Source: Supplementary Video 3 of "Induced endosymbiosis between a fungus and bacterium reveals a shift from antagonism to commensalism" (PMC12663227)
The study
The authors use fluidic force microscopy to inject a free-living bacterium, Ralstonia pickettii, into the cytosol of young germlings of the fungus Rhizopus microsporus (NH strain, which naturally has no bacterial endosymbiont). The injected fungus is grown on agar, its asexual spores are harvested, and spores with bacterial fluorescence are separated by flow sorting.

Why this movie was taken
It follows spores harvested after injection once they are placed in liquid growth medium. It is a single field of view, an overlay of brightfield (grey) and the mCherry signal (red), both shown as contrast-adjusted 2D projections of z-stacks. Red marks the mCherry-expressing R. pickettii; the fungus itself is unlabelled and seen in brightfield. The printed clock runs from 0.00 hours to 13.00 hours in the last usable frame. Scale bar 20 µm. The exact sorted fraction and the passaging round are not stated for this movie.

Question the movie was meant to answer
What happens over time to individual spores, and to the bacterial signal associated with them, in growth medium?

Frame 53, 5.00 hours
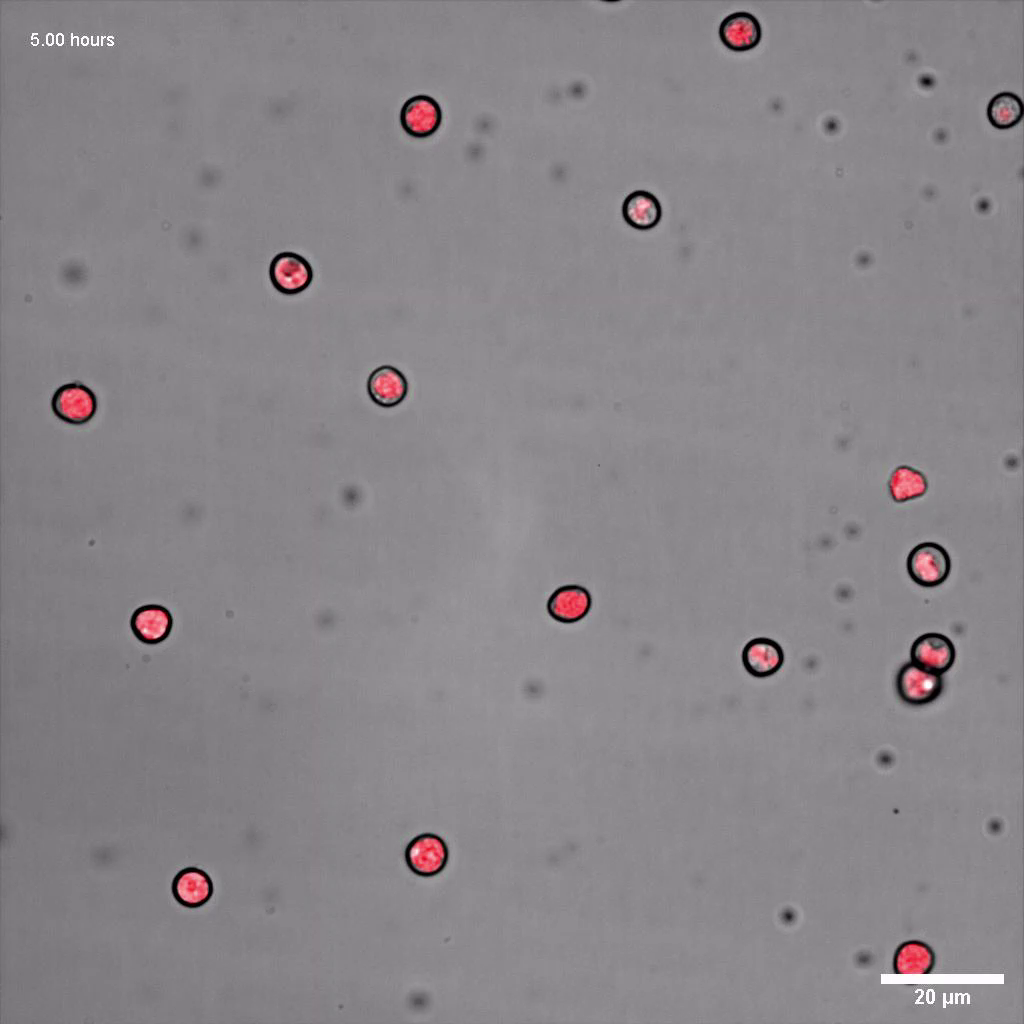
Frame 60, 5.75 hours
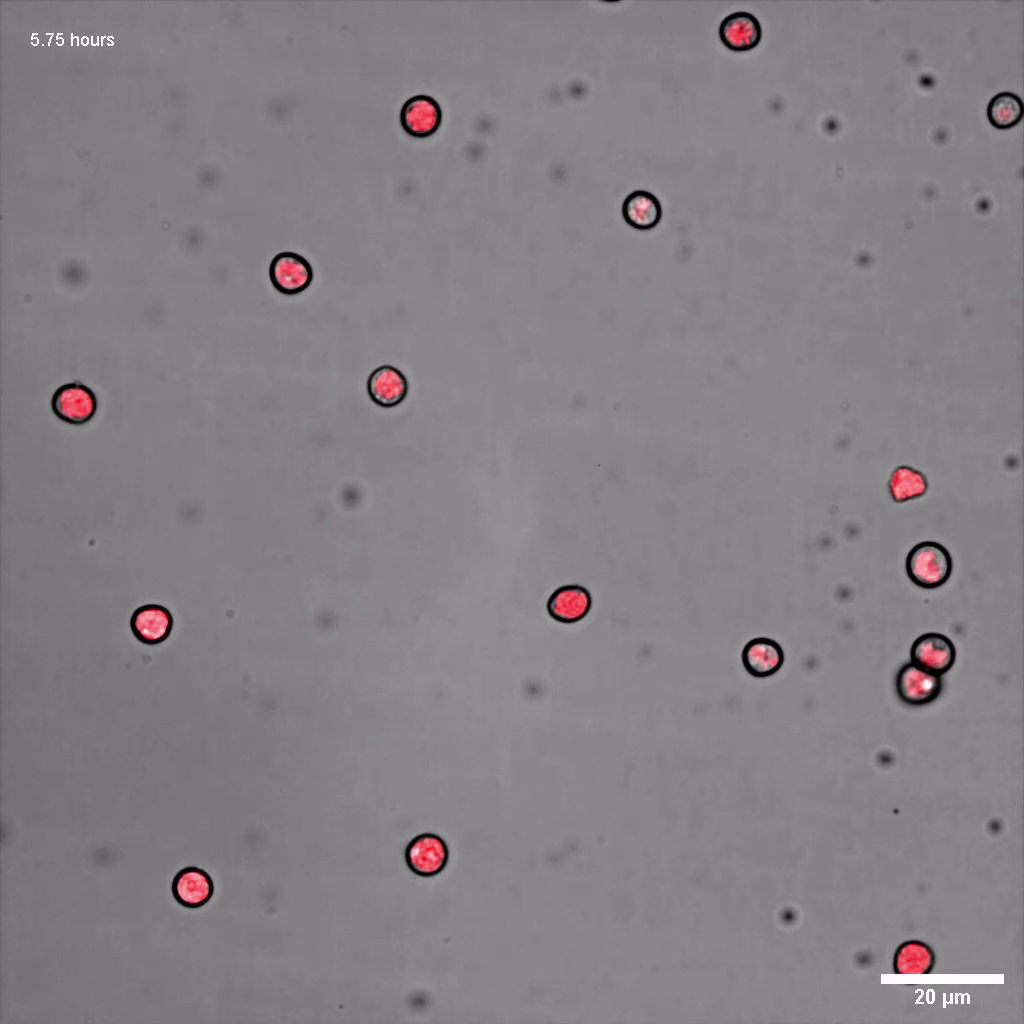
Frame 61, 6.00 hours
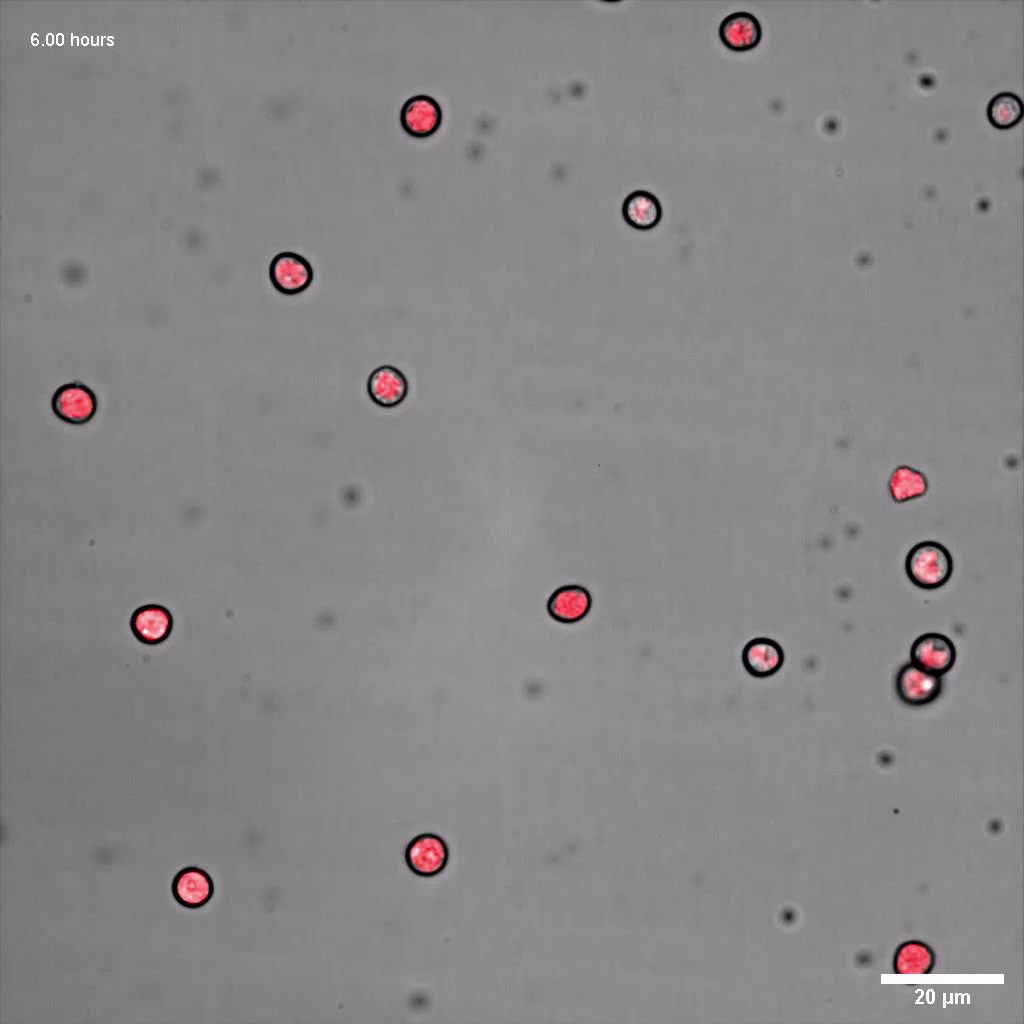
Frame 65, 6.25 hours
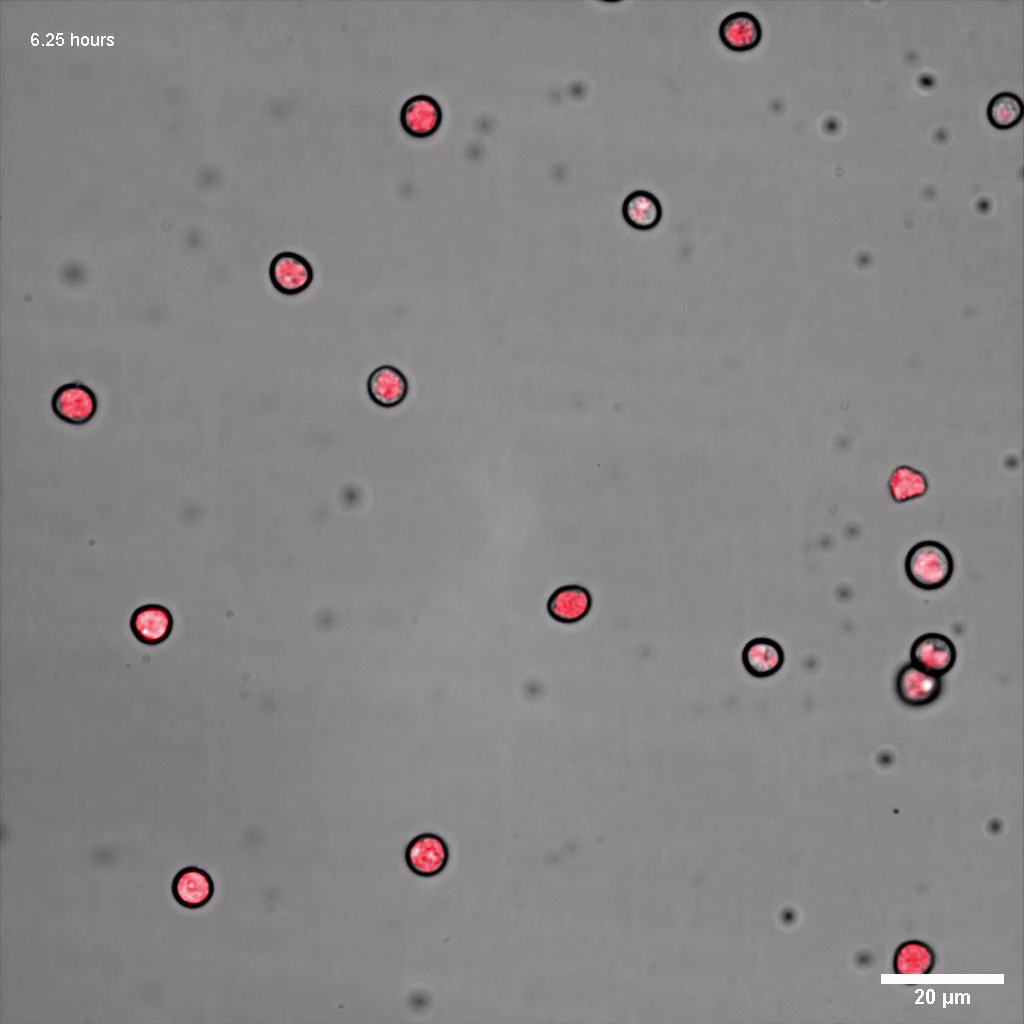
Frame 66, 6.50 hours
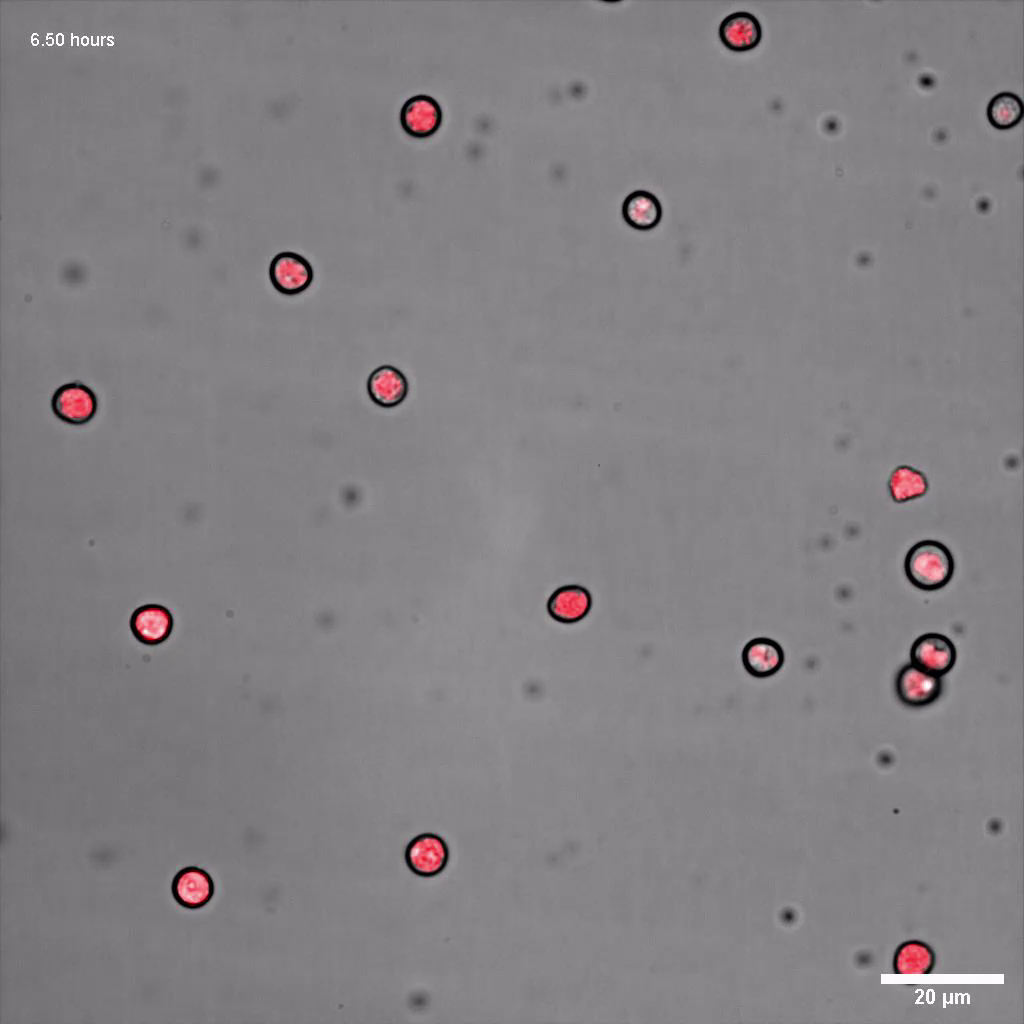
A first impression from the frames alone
One non-growing spore brightens until mCherry reaches its wall, then holds steady for hours without releasing rods. Frames: its mCherry creeps up from about 5 h, rises steeply around 7-8 h, rounds out to the wall rim and then looks nearly unchanged to 13 h, while most other loaded spores hold or fade. No rods or tuft appear beside it. Inference: R. pickettii may have filled a dying or defenceless spore until space or nutrients ran out, or the bacteria may have lysed and released mCherry evenly. Smooth filling right to the wall fits either. The plateau shows only that projected, possibly saturated, signal stopped rising. If real, a spore can hold an overgrown population without bursting, unlike its tuft-bearing neighbour.

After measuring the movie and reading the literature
Bacteria fill a swelling spore without visible escape
In one fungal spore that never sprouted, the bacterial signal spread outward toward the wall while the spore slowly swelled, and no bacteria were seen leaving by 13 hours; one other spore swelled in the same way until about 7 hours, when it shrank slightly and bacteria appeared outside.

The tests that would settle this could not be run: unsaturated mCherry, resolved rods in the core, and viability of spore or bacteria. What follows concerns two spores in one movie, one without release.

In growth medium, 12 of 15 measured objects lose red between 5 and 9 h (to 0.47-0.90). Three gain: the germinating spore, a spore that later carries a tuft of rods, and this one, by 1.29-fold, a clipped estimate. From about 6.5 h its red spreads outward over the black, unclipped rim, reaching 2.5-2.9 times the peer level by 9-11 h. No rods appear beside it, by a measure that readily detects the neighbour's rods.

Two parts of the first reading fail. The spore is not non-growing: it makes no germ tube but swells evenly to about 17% more outline area than its peers. And the plateau is not shown: the white core mixes rising brightfield with saturated red, while the readable rim flattens at 9-10 h and then falls.

The tuft spore follows the same course until about 7.25 h. Between frames 73 and 75, as rods first show, its relative area drops from 1.12 to 1.05; three of four sectors retreat by a pixel or less and one moves out, while the target keeps enlarging. Its area later partly recovers and its rim red keeps rising. A breach relieving pressure is a possible cause, not a tested one.

The best account is bacterial regrowth inside an ungerminated spore (65%). Even spreading of mCherry after lysis and refraction by the swelling spore remain rivals; clipping weakens the argument from the summed rise, which is also smaller than free doubling every 1.7 h would give. Swelling could equally be stalled germination.

The event repeats in none of the other movies; only Video 4 has comparable spores, and its slow spore germinates. The paper reports that high load prevents germination and that bacteria regrow in germinating spores. It plots load of non-growing spores only at the start, and its one non-growing example trace falls. The nearest paper I opened, from the same group, describes E. coli-filled hyphal compartments that go inactive and occasionally burst. Filling, then holding or bursting, is therefore known in kind; what is left as new is a spore, R. pickettii, and the measured swelling. Raw stacks of many heavily loaded spores with a viability dye would test it.

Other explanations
1. Bacteria lysed or leaky, mCherry spread evenly (about 15%). For: smooth texture, rim levelling then falling. Against: spreading alone does not raise the total, which rises while peers fade; but clipping means spreading signal out of saturated pixels could raise the measured sum, so this is not excluded. Lysis after growth, from about 9-10 h, is open.
2. Refraction or focus: the swelling spore throws light over its dark rim (about 12%). For: the dark ring thickens in all spores and the core brightens in brightfield. Against: peers with thickening rings lose rim red.
3. Display clipping: under 3% for the rim rise (unclipped); likely cause of the white, flat core.
4. Stalled germination as the cause of swelling, with bacteria growing alongside (about 35%, compatible with the main explanation). For: even swelling is the normal first step. Against: no germ tube by 13 h and only about 17% extra area.
5. Fungal autofluorescence at death (about 4%). Against: the tuft spore has the same course and real rods; not tested directly.
6. Released bacteria suppressed or lost (about 4%): paper media carry gentamicin to prevent extracellular growth; the tuft spore's rods are nonetheless easily seen.

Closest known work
PMC11560845 (Giger 2024, opened by keyword passages), the nearest: E. coli injected into R. microsporus; septum-bounded hyphal compartments became entirely filled, inactive, and occasionally burst open. Same filling with hold or burst. Left as new: R. pickettii, in an ungerminated spore, with slow swelling measured.
PMC12663227 (source, opened): same partners, load-dependent failure to germinate, regrowth in germinating spores; growth inside an ungerminated spore not described in the parts read.
PMC8926845 (opened by keyword passages): natural R. pickettii in R. microsporus; spores normally swell from 4.6 to 7.3 um in 6 h. Supports stalled germination as a rival; no overgrowth in the passages read.
PMC4845434 (not opened, search): Legionella release from amoebae, a distant analogue.

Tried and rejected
First crops and the first spot table missed the spore because the sheet title strip was not subtracted; discarded. Core R-G rejected as a measure of mCherry: it falls (183 to about 45) while the spore brightens, because R clips and brightfield rises. Core plateau rejected as evidence of growth arrest for the same reason. 'Steep at 7-8 h' partly reflects a movie-wide brightness step at about 7.8 h. Bleaching and focus drift checked with peers: both run opposite to the rise.
Measurements against my reading: summed red rises only x1.29 and is x1.20 at the end; rim red falls after 10 h; the tuft spore's S sector moves outward, not inward, at release, its rim red goes on rising afterwards (1.5 to about 2.5), and its relative area partly recovers to 1.09 by frame 127, though rods touching the outline may inflate that; Video 4 and the Fig. 3a non-growing trace do not repeat the rise. Searches on spore overgrowth, filling or release gave nothing closer than Giger 2024.

